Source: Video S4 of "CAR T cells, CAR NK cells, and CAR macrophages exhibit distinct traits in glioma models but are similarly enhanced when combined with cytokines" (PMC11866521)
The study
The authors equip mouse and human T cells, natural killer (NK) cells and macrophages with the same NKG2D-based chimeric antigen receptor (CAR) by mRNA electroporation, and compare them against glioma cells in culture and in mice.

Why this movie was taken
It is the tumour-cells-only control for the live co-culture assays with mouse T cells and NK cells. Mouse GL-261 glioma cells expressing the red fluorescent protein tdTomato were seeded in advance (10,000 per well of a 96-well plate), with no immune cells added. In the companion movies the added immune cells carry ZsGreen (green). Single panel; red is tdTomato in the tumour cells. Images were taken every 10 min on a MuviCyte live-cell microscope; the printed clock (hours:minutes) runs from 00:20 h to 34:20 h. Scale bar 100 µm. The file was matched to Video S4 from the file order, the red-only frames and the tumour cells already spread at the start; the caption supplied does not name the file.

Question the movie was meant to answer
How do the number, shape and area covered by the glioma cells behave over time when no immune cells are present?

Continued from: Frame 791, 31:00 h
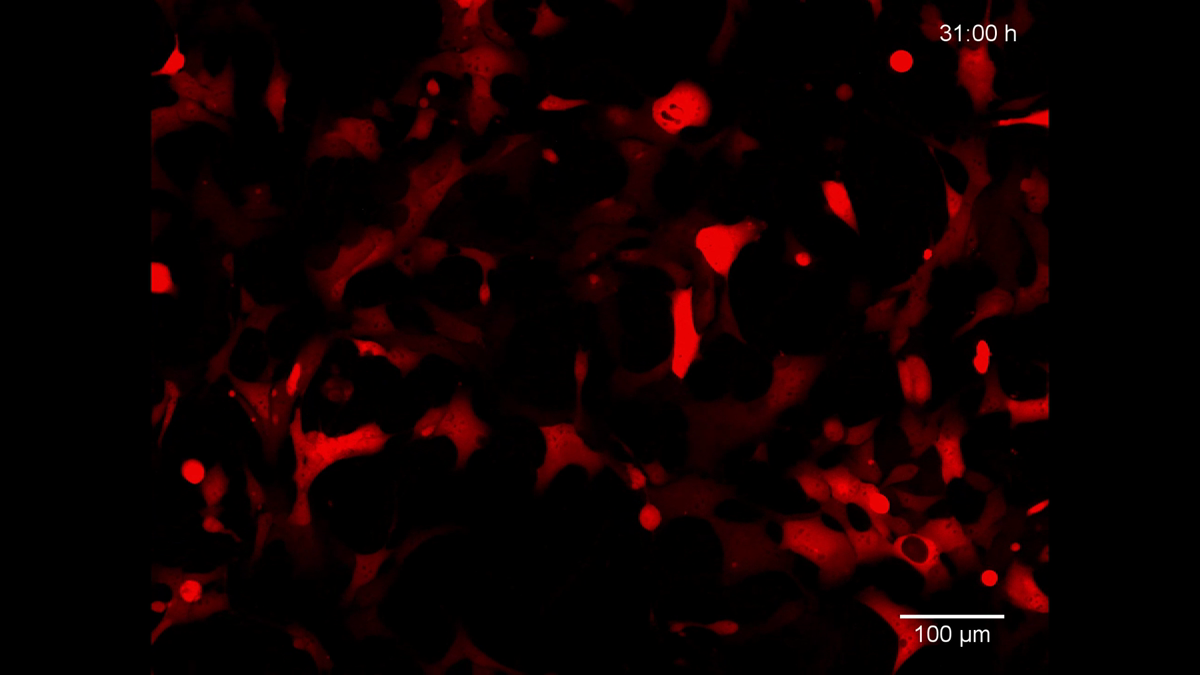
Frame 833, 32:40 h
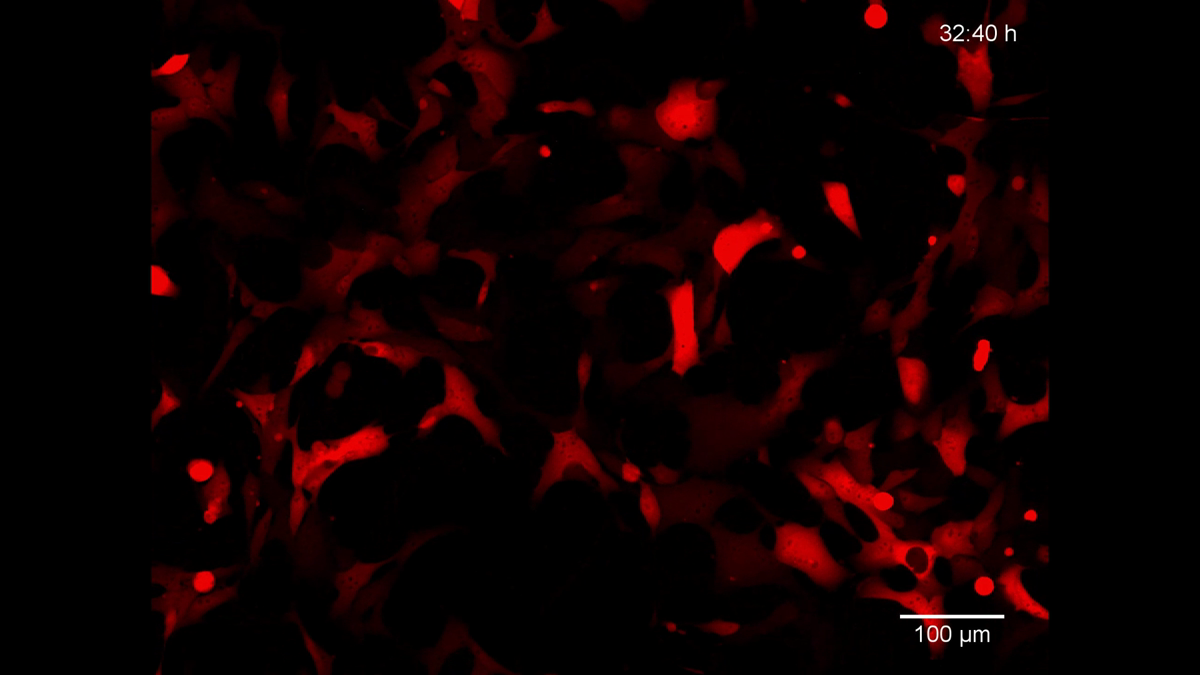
The glioma cells are resolving rounded states in both ways, some by probable division and others by respreading. In the left colony, the dim sphere stayed lobed and by 32:00 was a short row of bodies, two clear ones by 32:40. At the left edge, a small cell rounded on a retraction fibre, became a pair at 31:30, then broke into beads that gathered against its neighbour. Both are probably divisions, the second with blebbing or fragmentation as an alternative. The mid-field tethered ball instead elongated by 31:50 and is now a spindle with no second body, so its rounding was detachment.

The top-centre cell's dark spots coalesced, then vanished by 32:20; it has since become angular, with short corner processes. That reversible clearing favours vacuoles that emptied or gaps between folds that closed, in a living cell regaining adhesion.

The upper-right sphere has not split more than 2 h after rounding. It drifted about 50 µm while staying smooth and tdTomato-bright, so it is probably weakly attached, although a prolonged mitosis is possible. The large left-edge spheres also persist undivided.

The slit-bearing cell near the right closed its cleft by about 31:50 and became one wedge, weakening the paired-daughters reading. The upper central crescent bent around the neighbouring gap, probably pulling between adhesions. I see no clear lysis, and the large gaps remain open.

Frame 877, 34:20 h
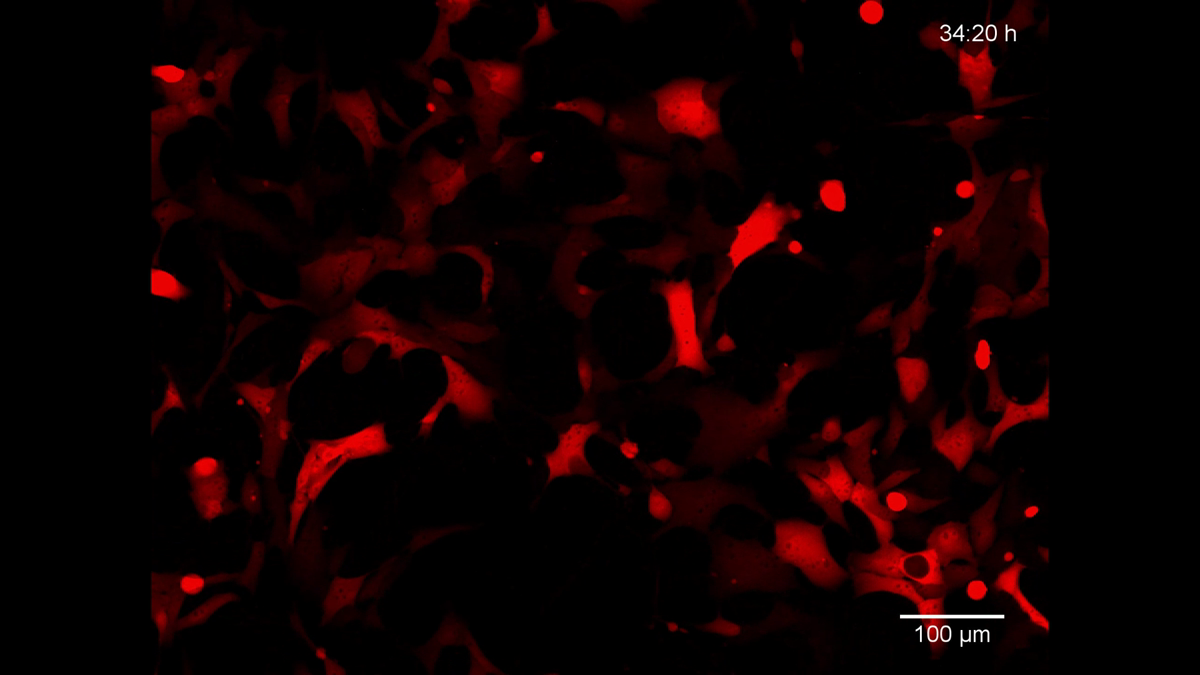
The glioma cells are rearranging their adhesions right to the end, with no clear new division or lysis. The upper central crescent straightened by about 33:30: its blunt lower end sharpened into corners along the gap while the cell drew up toward its other end, probably as new adhesions formed and took tension. Its wedge-shaped neighbour held its shape until 33:40, then collapsed within 20 min into a smooth body about 25-30 µm across, either mitotic entry or detachment. An angular cell nearer the right edge also rounded. In the left colony gap, the two dim bodies drew into one oval against the upper rim by 33:40, so that division may be incomplete or one daughter may lie over the other.

Beside the central strap, a small bright body appeared by 33:30, probably a thin, dim cell pulling in. A gap opened beside the mid-field polygon as its neighbours drew apart. The upper-right sphere is still undivided nearly 4 h after rounding, making normal mitosis unlikely, though it keeps its tdTomato.

Over 34 h this tumour-only population kept dividing and moving with only one probable lysis, and tdTomato-positive area rose from about 12% to 33% of the field. Single-cell rounding or a local gap would therefore be poor evidence of killing, whereas a sustained field-wide fall in coverage would be unlike this well.

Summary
GL-261 cells grip the plastic, pull on it with actomyosin, crawl, and round up to divide. tdTomato reports cell outline, thickness and, roughly, membrane integrity. At 00:20 spindles and polygons were scattered over mostly free substrate. Divisions recurred from 00:30, with a local burst at 04:00-05:20, others through the middle hours, and a few probable ones as late as 31:30-32:40; some daughters began respreading within tens of minutes, others took about an hour. By 11:10 local colonies had formed, and by 19:00 many dim, flat cells lay between the bright ones. By 27:40 the cells formed a branching network around rounded gaps, which persisted at 34:20. Clear divisions seemed fewer late on, though crowding made them harder to follow. Throughout, cells also detached, recoiled, blebbed and respread without dividing, so several suspected deaths and completed divisions had to be revised. One cell, spherical for about 12 h, swelled and then probably lysed, losing about three quarters of its tdTomato between 24:50 and 25:00.

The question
The movie answers this partly. Without immune cells, the glioma population expands: tdTomato-positive area rises almost without interruption from about 12% of the field at 00:20 to 33% at 34:20. The rise quickens from about 0.5% of the field per hour early on to 0.9% at 20-28 h, then slows to about 0.4%, still far from confluence. The dimmest, thinnest cells fall below detection, so these are lower limits. Individual area fluctuates as cells round and respread, while shape shifts from mostly isolated spindles and polygons toward connected, stretched cells. Visible divisions support increasing number, but overlap, dim cells and migration across the field edge prevent an exact count or doubling time, and spreading contributes to coverage. One field without replicates, a nuclear label or a death dye cannot give a background death rate. For comparison, tumour area also rose about threefold in the companion well with mock T cells, but had fallen by more than half by about 11:30 with CAR T cells; these are single wells with different starting densities.

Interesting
1. The cells border gaps with smooth, inward-curving edges (27:40, 34:20). Actomyosin tension between anchored corners could hold them open; confidence is moderate, because unlabelled cells might occupy some gaps. Phase contrast, traction microscopy and myosin inhibition would test this.

2. Knobbly, apparently dying cells often recovered (14:30, 15:50, 23:50), and some apparent daughter pairs rejoined (22:00, 25:30). One central cell looked cleaved at 03:00, then stayed a single outline until it came apart at 14:30. I am confident that blebbing is often reversible here, but only weakly that cytokinesis failed, since overlap looks similar. A nuclear reporter, a membrane label and caspase or annexin V imaging would separate mitosis, binucleation and apoptosis.

3. A bright cell above the scale bar surrounds a dark oval at 27:40 and keeps it until 34:20. The oval's signal stays well above that of the neighbouring gaps, so an empty gap is unlikely; a dim neighbour overlapped or engulfed, or a vacuole with cytoplasm above it, fits better. Confidence in either is low; confocal stacks, LAMP1 staining and mixing two differently labelled GL-261 populations would distinguish them.

